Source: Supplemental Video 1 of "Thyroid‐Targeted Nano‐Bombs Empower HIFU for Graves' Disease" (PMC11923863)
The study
The authors build nanoparticles called PSAPI, meant as an aid to high-intensity focused ultrasound treatment of Graves' disease. The particles have a PLGA and silica shell, a polydopamine coating, loaded iodine and antibodies against the thyroid-stimulating hormone receptor (TSHR). The study tests their toxicity, cellular uptake and effects with ultrasound.

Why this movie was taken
To watch particle uptake live in two human lines sharing one glass-bottom dish: Nthy-ori 3-1 (thyroid follicular epithelium) and NCM460 (colon epithelium, described as lacking TSHR and the iodide transporter NIS). Cy2-labelled PSAPI is pumped in continuously at 100 µL per min. Single panel. Green is probably Cy2; the text does not explain the red signal, which may mark one cell type. White lines are drawn on the frames, apparently as region boundaries; which region holds which line is not stated. This method cannot separate internalised from non-internalised particles. The text describes a 120 min period; no clock or scale is printed, and the frame interval is not given.

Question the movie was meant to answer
How does particle fluorescence change over time in each cell type, and does it differ between them?

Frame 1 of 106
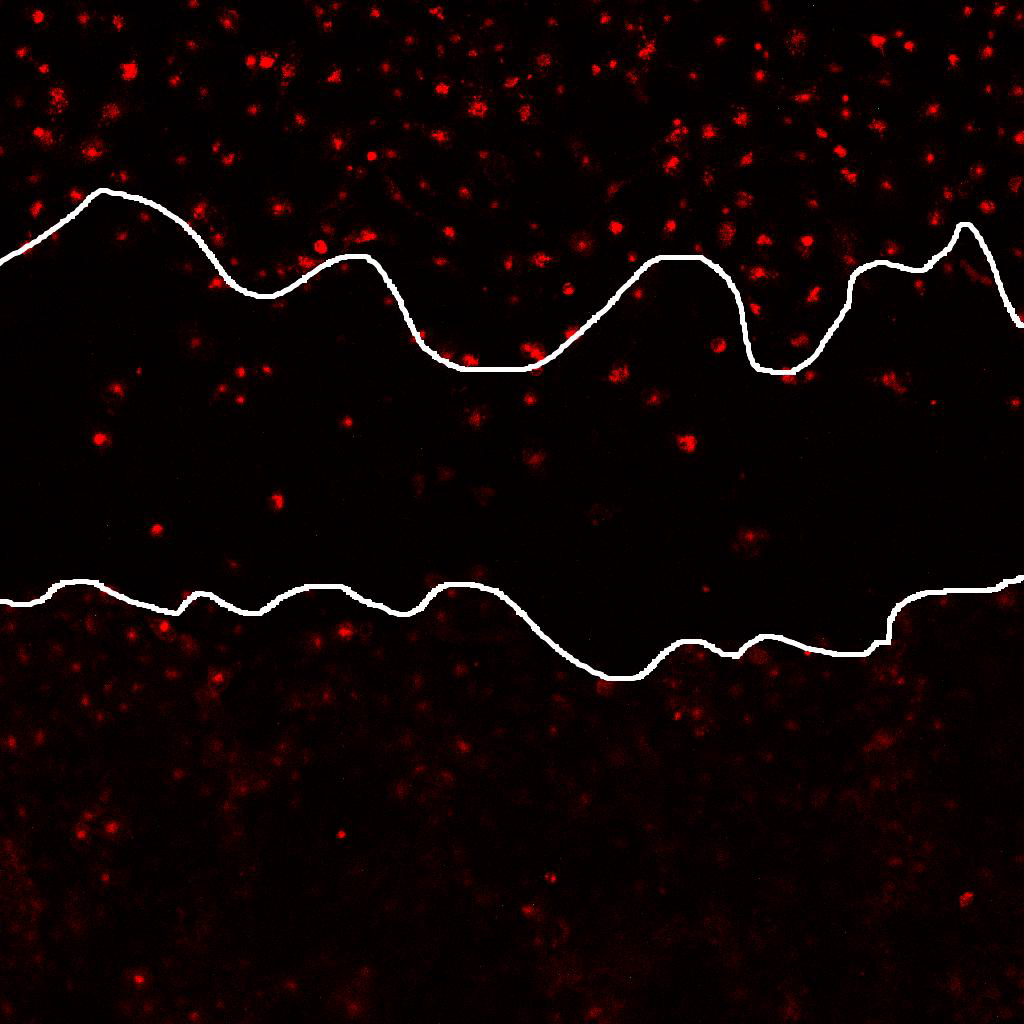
Two human epithelial populations share this dish: thyroid follicular cells (Nthy-ori 3-1) and colon cells (NCM460), so both meet the same infused PSAPI. In the thyroid, follicular cells carry TSHR, a G-protein-coupled receptor that senses TSH and drives hormone production and growth. Anti-TSHR antibodies on the particles should let them dock on cells bearing the receptor, and receptor-bound cargo can then be drawn in by endocytosis. How much receptor the Nthy-ori line keeps is disputed: one study barely detected its TSHR and NIS transcripts [PMC7577408], while another found TSHR protein [PMC13116956]. The colon cells, described as lacking both, test how much accumulates without that target, since polydopamine-coated particles may also stick to membranes or enter by non-specific endocytosis.

At the start, the cells show essentially no Cy2 signal, as expected if few or no particles have yet bound, so later gains can be judged against a low baseline. The unexplained second label separates two populations: one holds many bright, discrete, roughly cell-sized spots, while the opposite one is mostly dim and diffuse with a few bright spots. Between the drawn borders lies a sparsely labelled gap with scattered labelled cells, probably strays or migrants from the brighter side. The label may mark one line, but this frame cannot say which is thyroid. Even later, Cy2 will report association with cells, not proven internalisation.

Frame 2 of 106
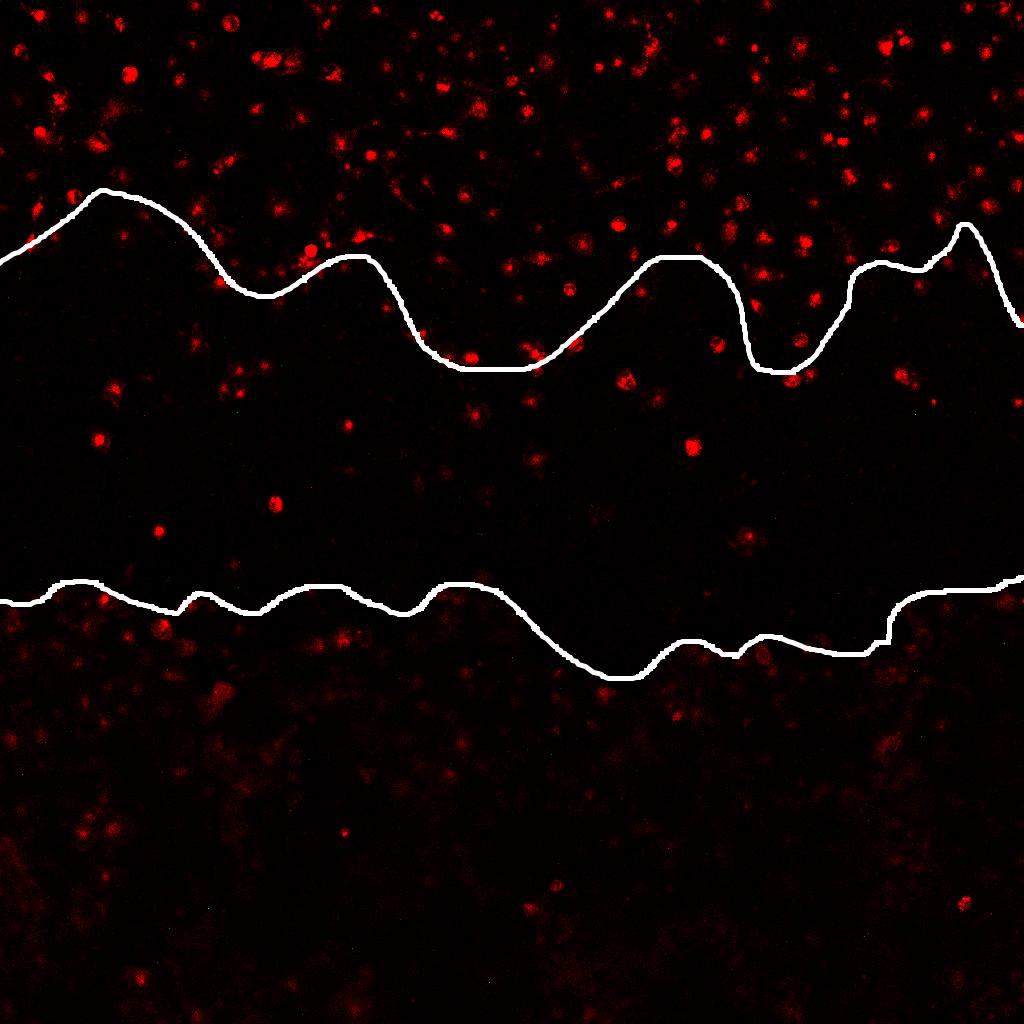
Neither population has visibly gathered PSAPI yet: no Cy2 signal above scattered specks appears on the brightly labelled cells, on the dim population opposite or on the strays between them. Particles probably still have to be carried in and mixed, settle onto the cells and build up on the membrane before they can be detected, so this silence doesn't yet distinguish TSHR-guided docking from non-specific sticking.

The second label changes its look over the whole dish at once. Several bright cells, including strays in the gap, look rounder with darker interiors, as if the label fills cytoplasm or organelles and spares the nucleus or vacuoles, while the diffuse signal of the dim population falls by about a third. Cells in separate territories would hardly change shape together in one step, so a different optical section is more likely than true rounding. Strays shift by less than about half a cell width in differing directions, which could also come from slicing tilted cells at another height. Nothing resembles a front closing the gap.

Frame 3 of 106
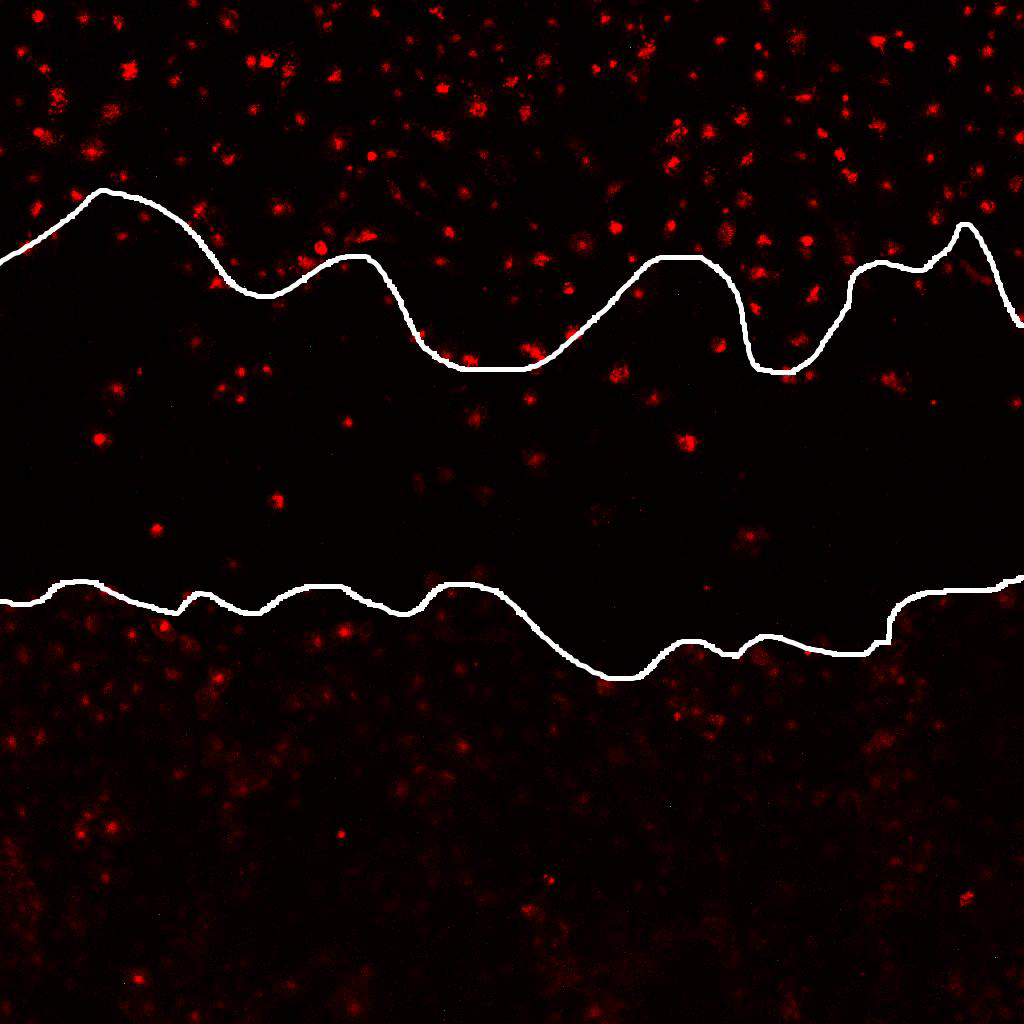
PSAPI has still not built up detectably on either population: the labelled cells, the dim cells opposite and the strays between them show no Cy2 above isolated specks. Binding, if it has begun, remains below what this imaging can detect, so TSHR-guided and non-specific attachment still can't be compared.

The cells return almost exactly to the appearance and positions they had in the first frame. The ring-like profiles noted last time give way to compact or ragged patches, the diffuse signal in the dim population comes back to its starting level, and the strays sit where they began, within a few per cent of a cell width. Living cells that had rounded up or crawled would not undo it so precisely in one step. The previous view was therefore probably a different optical section, or a frame out of time order, and says nothing about rounding, membrane ruffling or migration. The two populations remain separate, with no advance into the gap, as particle delivery continues.

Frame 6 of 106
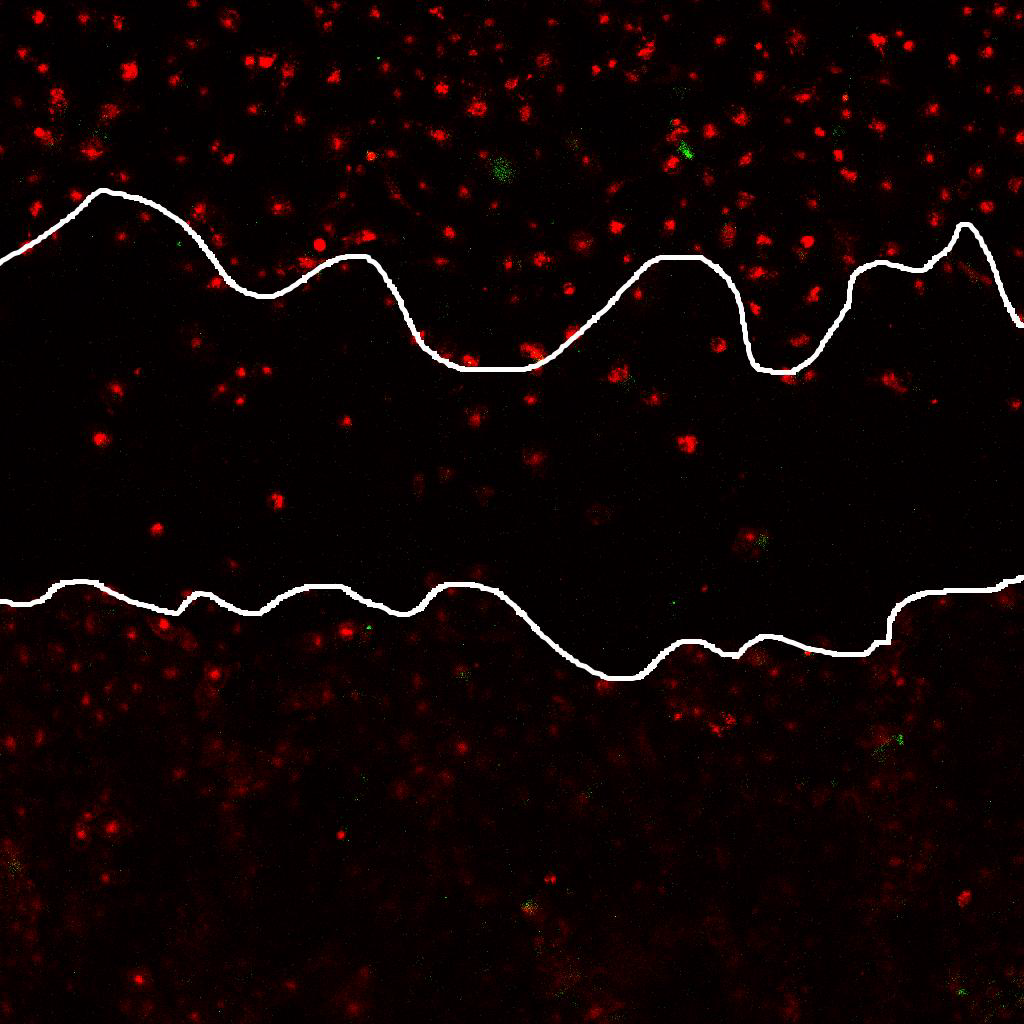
The infused PSAPI has reached detectable levels for the first time. Mottled, roughly cell-sized Cy2 patches appear abruptly in the latest frame, two of them prominent among the brightly labelled cells, one beside a stray in the gap, and several in the dim population. Onset in both territories at once suggests that particles arrived across the dish together. It shows no preference for one line yet, so these first deposits could reflect TSHR docking, non-specific polydopamine adhesion, or aggregates settling onto cells.

Most cells remain without visible Cy2, and many patches lie beside the second label rather than over it. The first cells marked may be unusually sticky or damaged, since uniform receptor binding should mark many neighbours. Fine Cy2 specks also appear across the gap, either suspended particles or a change in detection sensitivity, so the abruptness may be partly optical.

Most cells hold their places. One ragged labelled cluster in the dim population shifts back and forth, probably loosely attached and moved by flow.

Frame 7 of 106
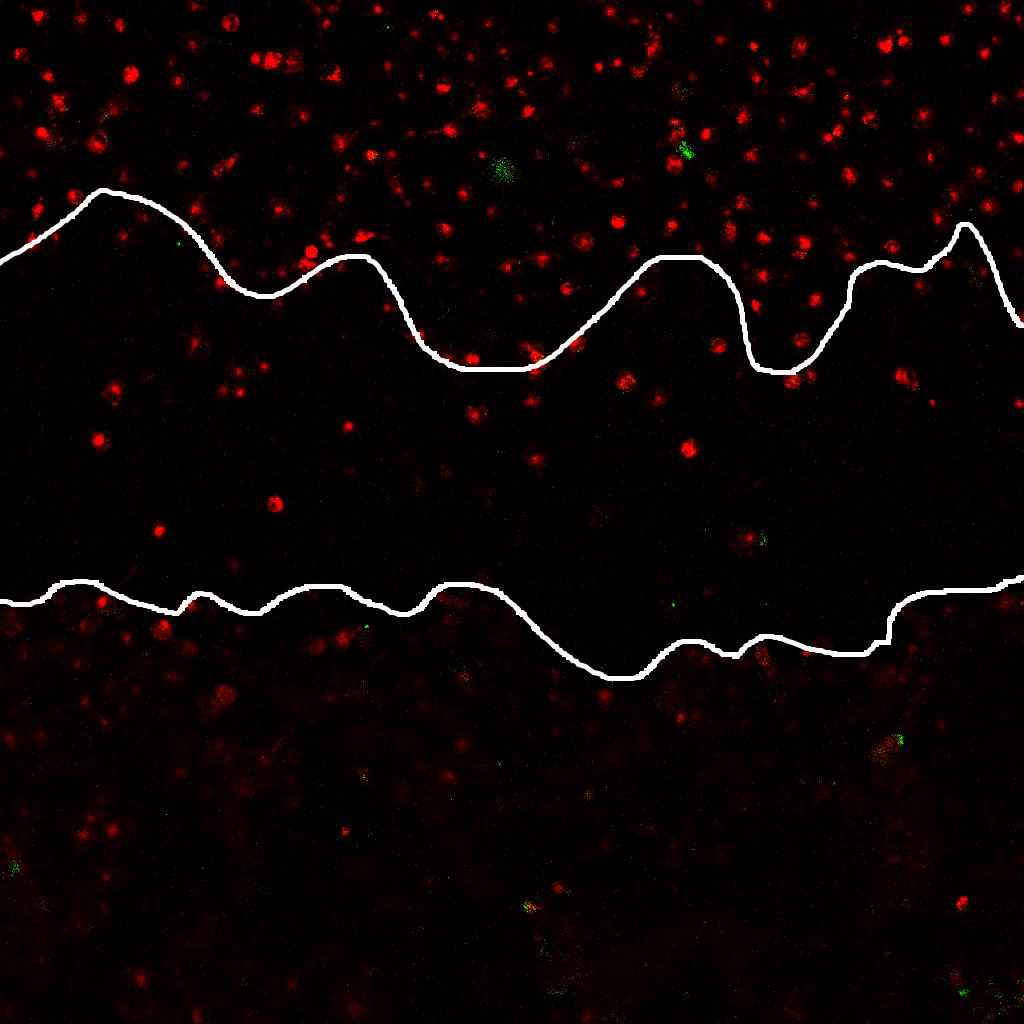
The PSAPI deposits that appeared last time are holding their places, which suggests that they are particles attached to cells or to the dish rather than aggregates drifting past. The two main Cy2 patches among the brightly labelled cells, the one beside a stray in the gap and several in the dim population all persist without clear growth. Fainter patches, including one beside a stray near the upper border, have weakened, so these may be loosely held or near the focal limit. Most cells in both populations still lack visible Cy2, so no broad uptake or TSHR-dependent preference has emerged.

The second label jumps back to the view seen once before, in frame 2: many brightly labelled cells show rounded profiles with darker interiors, and the diffuse signal of the dim population falls by about 40%. The strays also return to their positions of that frame. This recurrence favours two alternating optical sections, or early frames out of time order, over repeated rounding or movement. The ragged cluster in the dim population, also missing from that earlier view, is gone, so it probably lies outside this section, though a loosely attached object could have been carried off by flow.

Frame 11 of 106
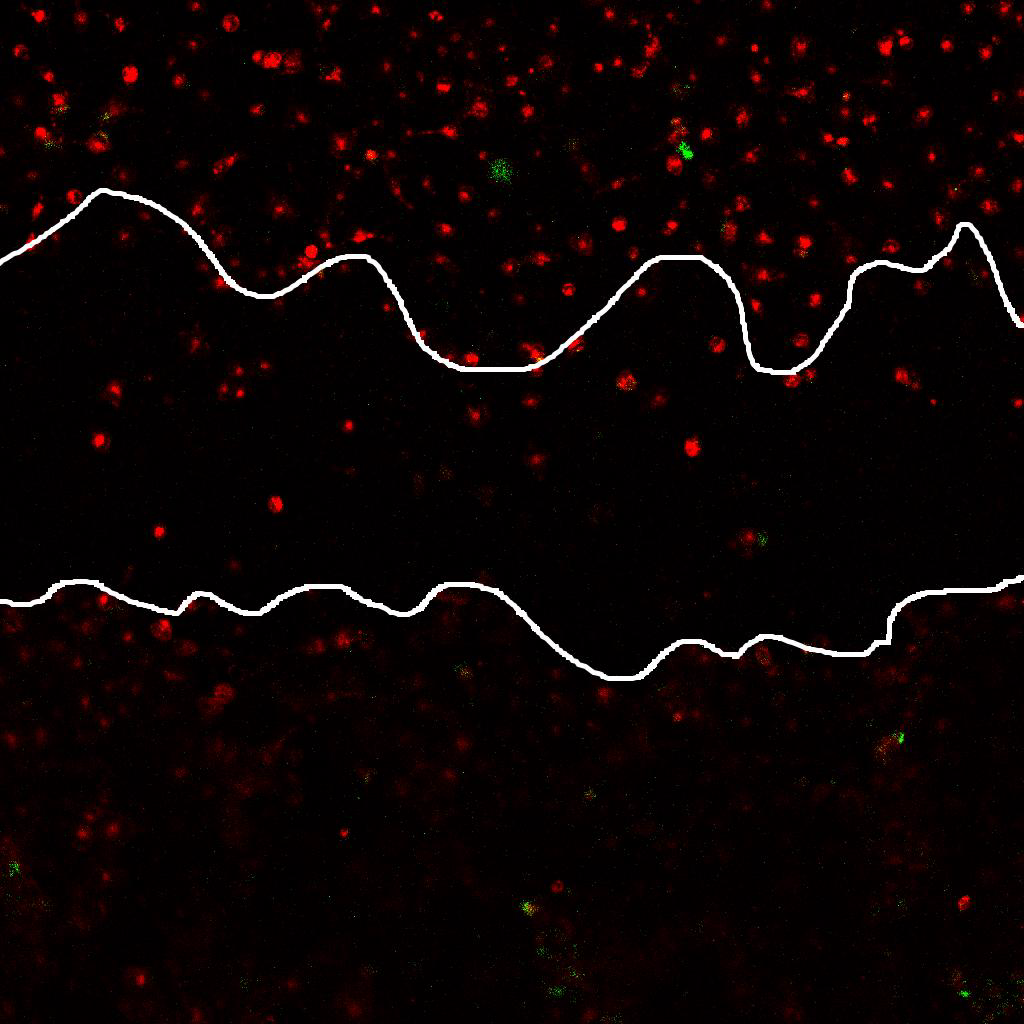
PSAPI is beginning to build up slowly at sites that already held it, as expected if attached deposits keep capturing particles from the continuous infusion. The compact Cy2 patch among the brightly labelled cells fills in gradually and its diffuse neighbour becomes somewhat denser. Several deposits in the dim population also strengthen, including one beside an elongated labelled cell. The patch next to the stray in the gap barely changes, so the gain isn't uniform across the dish, which argues against a simple sensitivity change.

Faint Cy2 also now shows on or beside a few more cells in both populations. This could be early membrane binding, but most cells remain unmarked. Such patchiness fits sticky or damaged cells, or particles clumping onto existing deposits, better than widespread TSHR docking, though receptor levels may vary between cells. Neither line clearly leads yet.

Cells largely hold position, and the strays shift only slightly, with no advance into the gap.

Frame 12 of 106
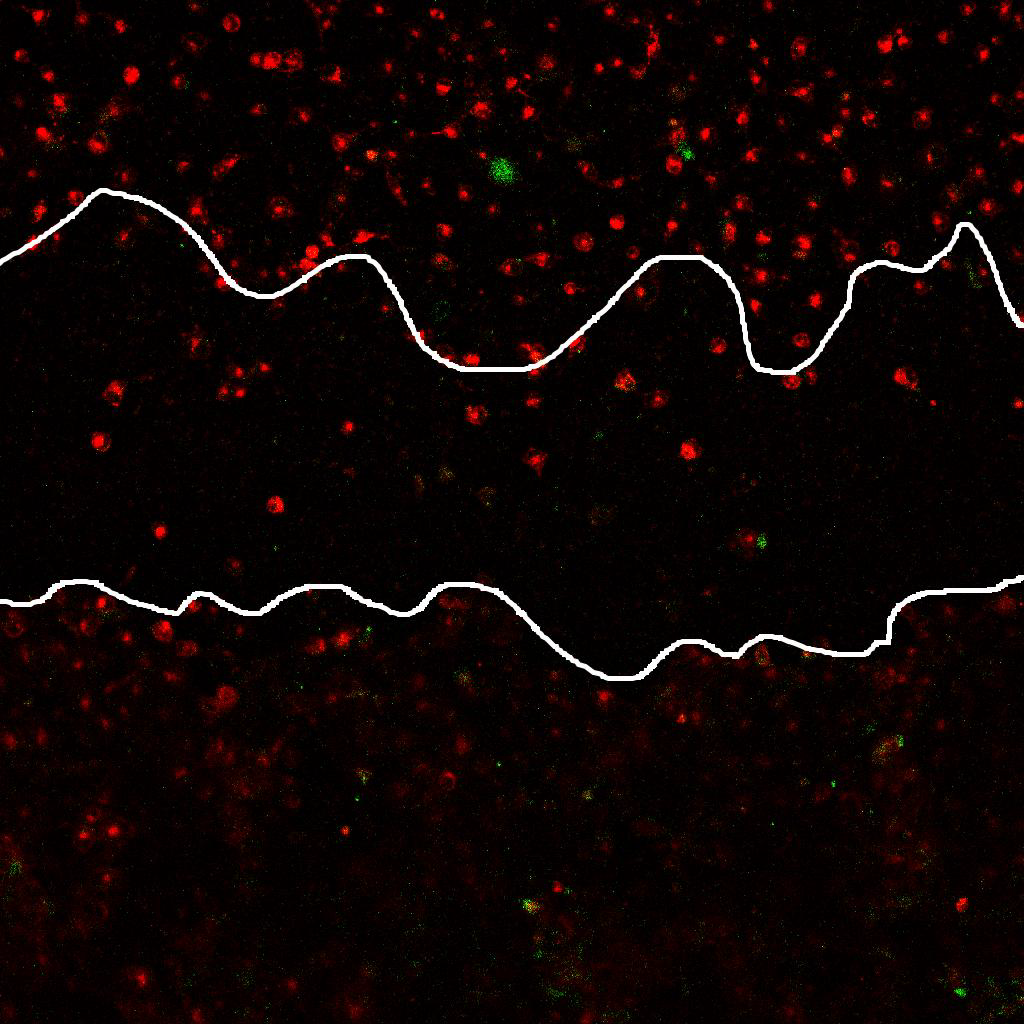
PSAPI signal steps up across the whole dish at once: between neighbouring frames, average Cy2 nearly doubles over the brightly labelled cells and rises about two- to threefold over the dim population and the gap. Receptor docking or endocytosis would hardly speed up everywhere in a single step, so most of this is probably a change in focus or detection that reveals particles already present. The second label brightens and sharpens at the same moment, with rings and short extensions reappearing, which supports that reading.

The deposits respond unequally, as they would if they lie at different heights. Among the brightly labelled cells, the diffuse patch doubles while its compact neighbour loses about a third and breaks up. The deposit beside the stray in the gap also doubles, and those in the dim population change by less, some up and some down. Shedding of loosely held particles from the compact patch is also possible.

Faint mixed-signal patches in the gap become easier to see, perhaps dim cells with a little bound PSAPI. Most cells still lack obvious Cy2, so no TSHR-dependent preference has emerged. One stray looks more angular, as a spread, attached cell might, but the strays barely move.

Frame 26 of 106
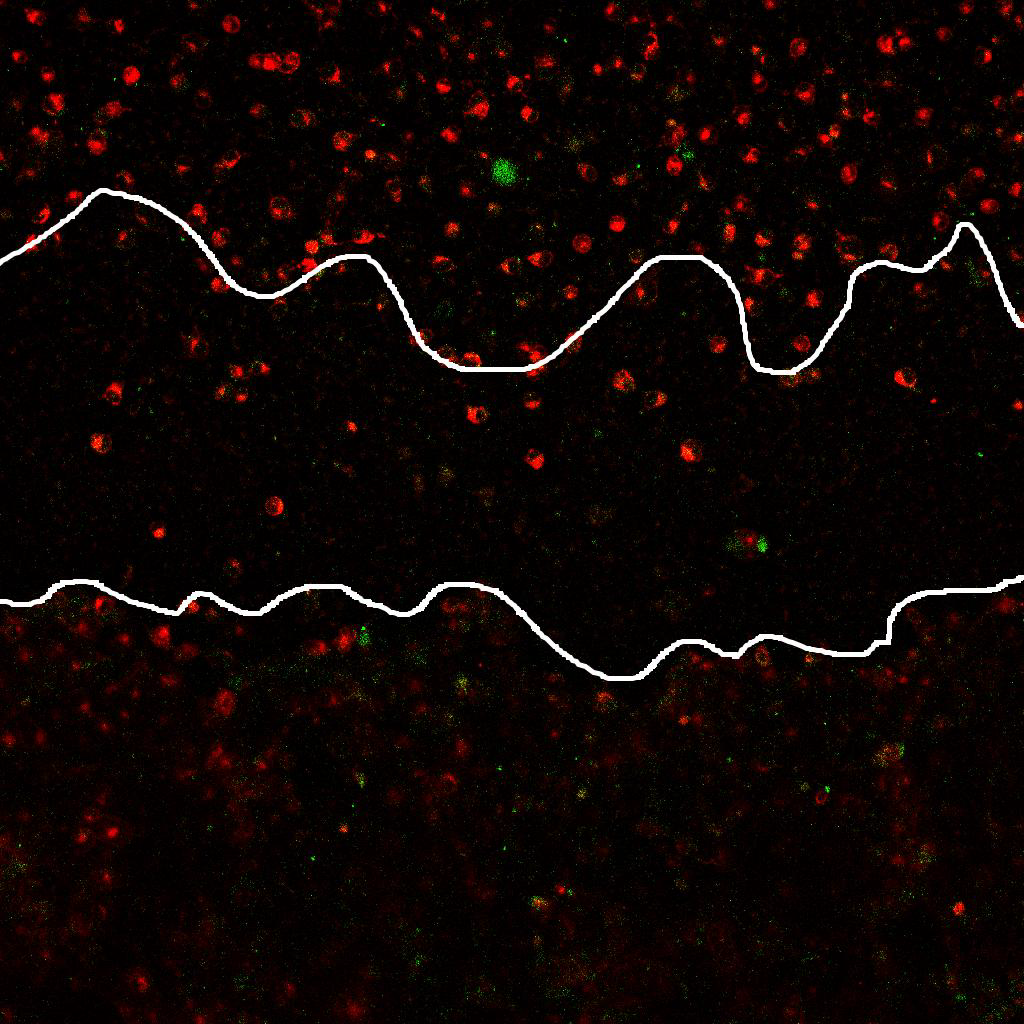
PSAPI association is spreading from a few isolated deposits to many individual cells. The rise is steady through the whole interval, with average Cy2 climbing by about half in both territories and the gap. Faint Cy2 emerges on numerous brightly labelled cells, especially along their border, and on several strays in the gap. It mixes with the second label, which hardly brightens meanwhile, and it also appears in the darker parts of cells, so simple bleed-through is unlikely. This is better evidence of gradual accumulation than the early patches were, and it weakens the idea that only sticky or damaged cells take up signal. Receptor docking followed by endocytosis could produce it, but so could non-specific membrane adhesion.

The dim population also gains diffuse Cy2, most in the band of cells facing the gap, and one deposit near its border enlarges while others fade. On average the brightly labelled territory still holds slightly more, so a preference for either line remains unproven. More suspended particles probably contribute, since fine specks increase even in sparsely labelled areas. The dense patch among the bright cells persists while its neighbour stays weak. A stray in the gap now has Cy2 on both sides. Cells stay in place, many now crescent-shaped in label, probably around nuclei or vacuoles.

